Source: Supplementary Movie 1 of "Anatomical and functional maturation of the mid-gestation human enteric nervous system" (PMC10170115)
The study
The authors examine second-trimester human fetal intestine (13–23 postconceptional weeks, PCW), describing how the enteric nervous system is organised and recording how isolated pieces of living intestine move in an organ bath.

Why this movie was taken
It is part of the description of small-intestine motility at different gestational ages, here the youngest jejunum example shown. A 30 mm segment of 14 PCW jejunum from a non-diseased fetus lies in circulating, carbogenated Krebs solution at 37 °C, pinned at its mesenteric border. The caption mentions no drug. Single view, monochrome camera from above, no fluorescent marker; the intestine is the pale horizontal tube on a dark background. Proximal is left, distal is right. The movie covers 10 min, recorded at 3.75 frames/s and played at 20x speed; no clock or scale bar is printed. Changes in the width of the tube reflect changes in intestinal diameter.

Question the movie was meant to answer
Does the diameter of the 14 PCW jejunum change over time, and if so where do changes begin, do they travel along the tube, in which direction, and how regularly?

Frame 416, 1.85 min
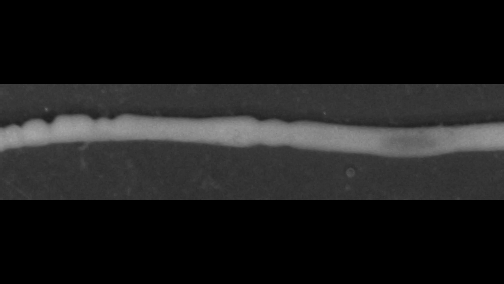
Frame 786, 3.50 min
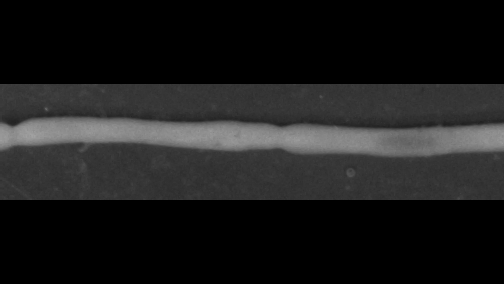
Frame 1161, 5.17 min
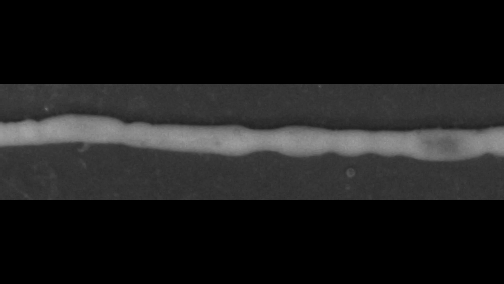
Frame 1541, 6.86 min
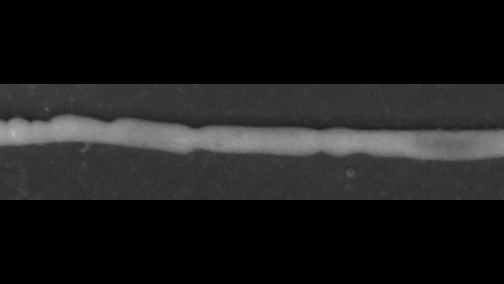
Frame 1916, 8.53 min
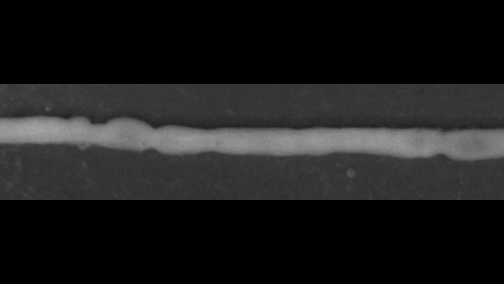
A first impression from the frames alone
The gut tube appears to roll slowly about its long axis. Seen: two faint dark wall marks keep nearly the same position along the tube and the same spacing. Both shift across the visible face from the lower toward the upper border. One moves from a little below mid-width at about 2 min to close to the upper border by about 5-6 min, then becomes hard to follow. The other moves from near the lower border to nearer mid-width, then largely stops. Inference: coordinated sideways displacement without axial sliding fits axial rotation by a fraction of a turn. Eccentric circular contraction, uneven longitudinal muscle tone along the pinned mesentery, or relaxing twist from mounting could drive it. The notes do not describe it. It also matters for interpretation: if contractions are one-sided, rolling could bring an arm of a wave into or out of profile and mimic its loss or recovery.

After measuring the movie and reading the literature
Middle of a fetal gut slowly rolls
In this one film of an isolated fetal gut, the middle of the tube slowly rolls by roughly a quarter turn or more around its long axis over five minutes, then stops and briefly rolls back; why it does so is untested, and the roll does not explain two clear changes in the contraction waves.

Two limits come first. The roll is sustained in one of six movies (0 of 5 others), and the two other films from the same age lack trackable texture. No film with paralysed muscle exists, so its cause is untested.

What is seen is clear. The first reader noticed two faint marks drifting across a 14-week fetal jejunum. In angles around the tube, one goes from 33 degrees below the midline at 0.7 min to 48 above it at 5.2 min, and the second follows. Two other textures rise with them. A tracker that ignores the marks finds the same direction in 12 of 12 time steps before 5 min at all 7 windows from x223 to x313, at about 20 degrees per minute mid-tube, then a stop, a brief reversal at 6.0-6.8 min, and swings. It recovers injected turns, and a speck on the bath floor stays still. The roll is under way at frame 1. Totals fall from about 118 degrees at x223-253 to 58 at x328 and about 20 near x418, so the distal half twists; the proximal end cannot be tracked.

What drives it is inference. A segment held along one border, mesentery cut away, may roll as mounting strain relaxes and muscle tone shifts. I first took the correlation of roll with sideways drift (-0.72) as support. It vanishes within the rolling period (0.07): the two merely share an early phase and a later stop and reversal. Roll does not follow local contraction strength either.

The worry that roll fakes wave loss fails in the two events tested. The middle ring's proximal arm disappears in half a minute on both edges while roll is steady, and the distal ring appears in true width, though roll there is poorly tracked. Both appear in the authors' diameter map.

A bolder idea, that contraction is stronger on one side of the wall and that side turns with the roll, is only suggestive. The dominant edge changes from upper to lower at two adjacent sites as the wall turns (0.93-0.96), but removing the time trend leaves 0.06 and 0.83; a neighbouring site follows tube bending better, and one distal site goes the opposite way.

The paper does not mention roll. The nearest review opened already says that side-to-side differences in contraction are invisible in diameter maps. What is left is a measured preparation movement: real, a caution for single-edge analysis, modest as biology.

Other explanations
Is it a roll? Loose debris or luminal contents: several textures move together and keep axial position; 1%. Camera or substrate drift: speck static; under 1%. Edge-normalisation artefact: A crosses ~80 deg while width changes by a few px, and its absolute y stays at 132-136 as the centreline moves 130 to 141; 1-2%.
What drives it (sums to 100 with the 50% mixed driver)? Passive mounting relaxation alone 20%: early onset for; reversal, non-decaying rate and acclimation against. Muscle tone or eccentric rings alone 20%: stop and reversal for; roll rate does not follow local contraction strength (r = -0.20) and it continues unchanged through the loss of the proximal arm, against. Krebs flow drag 10%: flow was not recorded, not testable; reversal unexplained.
Profile artefact (roll fakes wave loss): 5% for the proximal arm, 10% for the distal onset.

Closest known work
Nearest opened: PMC5900429 (passages), a review of gut video mapping. Same: it states that contraction is reported to differ between mesenteric and antimesenteric sides of small intestine and that diameter maps cannot identify the sites of such differences. Differs: no spontaneous roll in the passages returned; no human fetal gut. Left as new: a measured slow roll of ~80-120 deg in one unlabelled human fetal segment, and the check that it does not explain the wave loss.
PMC5319669 (passages), chicken embryo gut: mentions bulk movements of samples; no rotation hit.
PMC2254420 (keyword only), simulated motility maps: no rotation or asymmetry hit.
PMC12680748 (keyword only), muscle morphogenesis: no helical or rotation hit.
PMC8206791, PMC9768721: seen in search results only, not opened.

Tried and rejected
Edge detection in four other movies first locked on to black margins; redone. A per-pixel edge script returned nothing; replaced. First speck boxes failed; redone. Roll coupled to sideways drift: withdrawn as a mechanism, since it is absent within the rolling epoch (r = 0.07); the short-lag version was -0.45. Roll driven by local contraction strength: r = -0.20. Rocking of mark B at wave frequency (0.117 Hz, 1.6 deg RMS): not claimed, edge normalisation could produce it. Wall-fixed one-sided contraction: lowered after the partial and step-to-step tests. Eight literature searches returned no report of spontaneous axial roll of an isolated fetal gut; absence is limited to titles and abstracts.

